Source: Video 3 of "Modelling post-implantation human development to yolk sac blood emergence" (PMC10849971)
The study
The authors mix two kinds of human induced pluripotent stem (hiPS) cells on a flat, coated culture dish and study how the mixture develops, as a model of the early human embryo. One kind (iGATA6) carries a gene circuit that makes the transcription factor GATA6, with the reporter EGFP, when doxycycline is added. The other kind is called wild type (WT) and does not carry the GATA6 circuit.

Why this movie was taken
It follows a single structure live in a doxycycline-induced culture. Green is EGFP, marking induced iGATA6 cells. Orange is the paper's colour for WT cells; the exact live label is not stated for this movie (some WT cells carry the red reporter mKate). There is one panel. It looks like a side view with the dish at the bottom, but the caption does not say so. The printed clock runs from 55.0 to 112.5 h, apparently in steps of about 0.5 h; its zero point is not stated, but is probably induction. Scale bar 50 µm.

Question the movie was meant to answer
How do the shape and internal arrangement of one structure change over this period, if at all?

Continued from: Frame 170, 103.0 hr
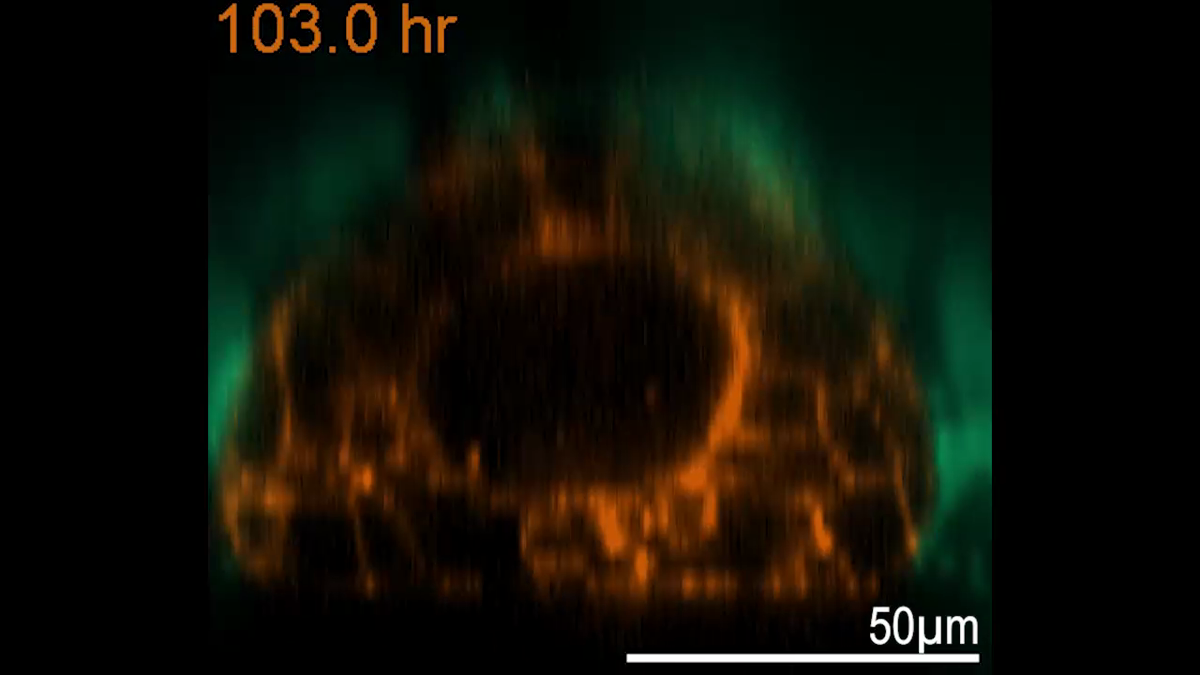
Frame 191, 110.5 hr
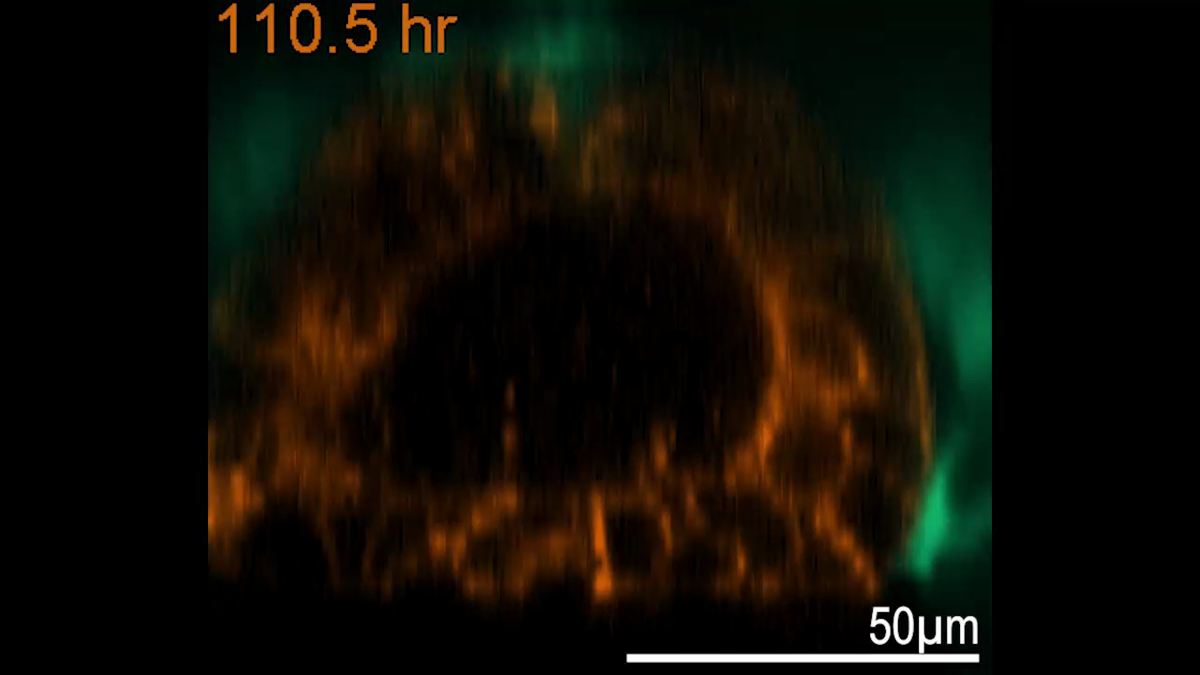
The WT epithelium enlarges its lumen again, in what now looks like sustained growth rather than the earlier reversals. After a brief haze over one side at 104.0 h, probably oblique wall, the cavity goes from about 44 by 32 µm to 51 by 33 µm at 105.5 h, and about 55 by 40 µm by 110.5 h. Fluid pumped across the epithelium would fit. The WT dome rises from roughly 67 to 74 µm while one flank wall thins from about 29 to 22 µm, so growth and wall stretching may both contribute. The dome also spreads: by 105.5–106.0 h it is at least 105 µm wide and meets the edge of the imaged field.

At 105.5 h the floor is most legible: box-shaped WT cells, about 16 µm tall, span from lumen lining to dish in what looks like a single layer. One floor cell appears as a thick-rimmed round profile about 17 µm across at 107.5 h and is gone by 108.0 h, perhaps rounding to divide. Small labelled bodies above the floor, from 106.5 h onward, may be shed fragments or bulging cell tips.

iGATA6 cells keep a thin, patchy cover over the crown but an EGFP-bright cell hugs one lower flank from about 103.5 h. EGFP-bright cells appear over the crown at 107.5–108.0 h, and by 110.5 h EGFP dips into a notch between two WT shoulders, perhaps an iGATA6 protrusion wedged there.

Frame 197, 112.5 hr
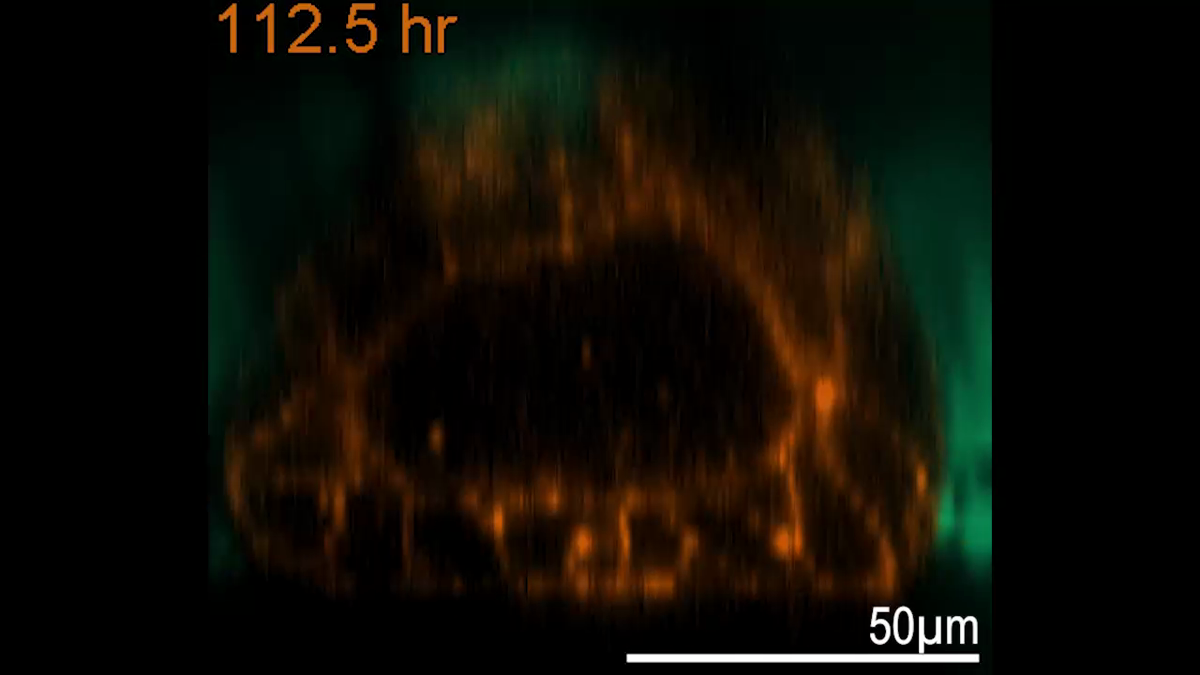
The WT epithelium broadens and flattens its lumen rather than continuing to enlarge it in every direction, so the sustained growth I inferred at 110.5 h is no longer clear. The cavity widens from about 54 to 65 µm by 111.5 h and is still about 61 µm at 112.5 h, while its depth falls from about 39 to 33 µm. Wall rearrangement around a similar fluid volume would fit, as would a shifted section.

At 111.5 h box-shaped floor cells about 14 µm tall span from a sharp lining to the dish, strengthening the single-layer reading. By 112.0 h flank cells are wedge-like, narrowing toward the lumen's corner. The roof is thicker, roughly 20–25 µm, although axial blur may exaggerate this; perhaps iGATA6 contact favours taller cells there, recalling epiblast beside hypoblast, with thinner amnion opposite. No fate marker tests that.

Small labelled bodies lie within the lumen throughout, most likely shed fragments. EGFP leaves the crown notch by 112.0 h, so that iGATA6 intrusion was transient.

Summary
WT pluripotent cells, under a cover of GATA6-induced iGATA6 cells, change from a compact cluster into an epithelium around a lumen. At 55.0 h the populations are already sorted, so this movie does not show how sorting occurs; another movie of the study shows iGATA6 cells moving over a WT disc between 12 and 48 h. The WT cluster widens from about 33 µm to 64 µm by 65.5 h and 92 µm by 78.5 h, probably through growth, division and rearrangement. A bright WT-labelled mass occupies its middle from about 60 h and breaks up by 75.5 h. A candidate cavity appears at 73–75.5 h, reaches about 43 by 20 µm by 80.0 h, and then persists. It probably fills with fluid transported by WT cells. Spreading then slows, to about 99 µm at 101.0 h and at least 105 µm by 106.0 h; one flank often lies at the edge of the imaged field from 81.0 h, so late widths are minimum values. The dome rises to about 74 µm. Abrupt narrowings at 88.0, 99.0 and 101.0 h all reverse, and could be wall bulges or section shifts. In mouse embryos, laminin-rich basement membrane from extra-embryonic cells polarises the epiblast into a rosette through integrins before a lumen opens [PMC3991392]; iGATA6 cells could supply such a cue here, but this movie does not test that.

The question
Yes, both shape and internal arrangement change. A small, solid-looking WT cluster becomes a broad dome whose bordered cells surround one large cavity, about 61 by 33 µm at 112.5 h, while the main iGATA6 layer stays outside. The movie answers this clearly at the level of the whole structure: compare 55.0, 65.5, 78.5, 90.5 and 112.5 h. It answers only partly how the change happens. The start of the lumen is interrupted and ambiguous, the section may move, WT label brightens and fades as a whole, and no marker shows polarity, fate, division or matrix. Without a WT-only control, it cannot show that iGATA6 cells cause the change.

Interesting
1. A bright WT mass precedes the lumen in roughly the same region (60–75 h). The movie's own title calls the precursor a rosette, and apical membrane gathering at a rosette centre would fit. But the mass sits at the display's maximum, so its structure is hidden, and it could be simply bright cells. Confidence is low to moderate. Live ZO-1 or podocalyxin reporters, with fixed aPKC staining, would distinguish these.

2. The WT epithelium becomes asymmetric: a roof about 20–25 µm thick beneath the iGATA6 cover, and a floor about 14–16 µm tall on the dish (111.5–112.5 h). In another movie of the study, a fixed structure has NANOG-positive cells near iGATA6 cells and ISL1-positive cells on the floor away from them, and human pluripotent cysts elsewhere form tall epiblast-like and flat amnion-like sides [PMC5547056]. That supports, but does not establish, epiblast–amnion-like patterning here; the floor cells are still box-shaped, not flat, and mechanics or axial blur could contribute. Test by fixing this structure for SOX2, ISL1 and TFAP2A, and by varying iGATA6 contact.

3. EGFP over the crown falls by at least 80% between 67 and 93 h and stays low, while individual flank and shoulder cells remain bright to about 99 h. Uniform bleaching or a general fall in circuit expression therefore explains it poorly. The cover may stretch, iGATA6 cells may move away, or signal may be lost as the crown lifts from about 36 to 61 µm above the dish. The dimming is fairly certain, its cause unknown. Test with a constitutive iGATA6 membrane label, GATA6 staining and three-dimensional tracking.

4. A 2–3 µm EGFP-positive spot stays at the base of one WT flank from about 79 to 96.5 h, the remnant of an iGATA6 foot seen there earlier. It is probably an iGATA6 fragment or process trapped under WT cells, and it suggests the section near the dish was fairly stable. Confidence in its persistence is high, in its identity low. A membrane label and nuclear marker would identify it.

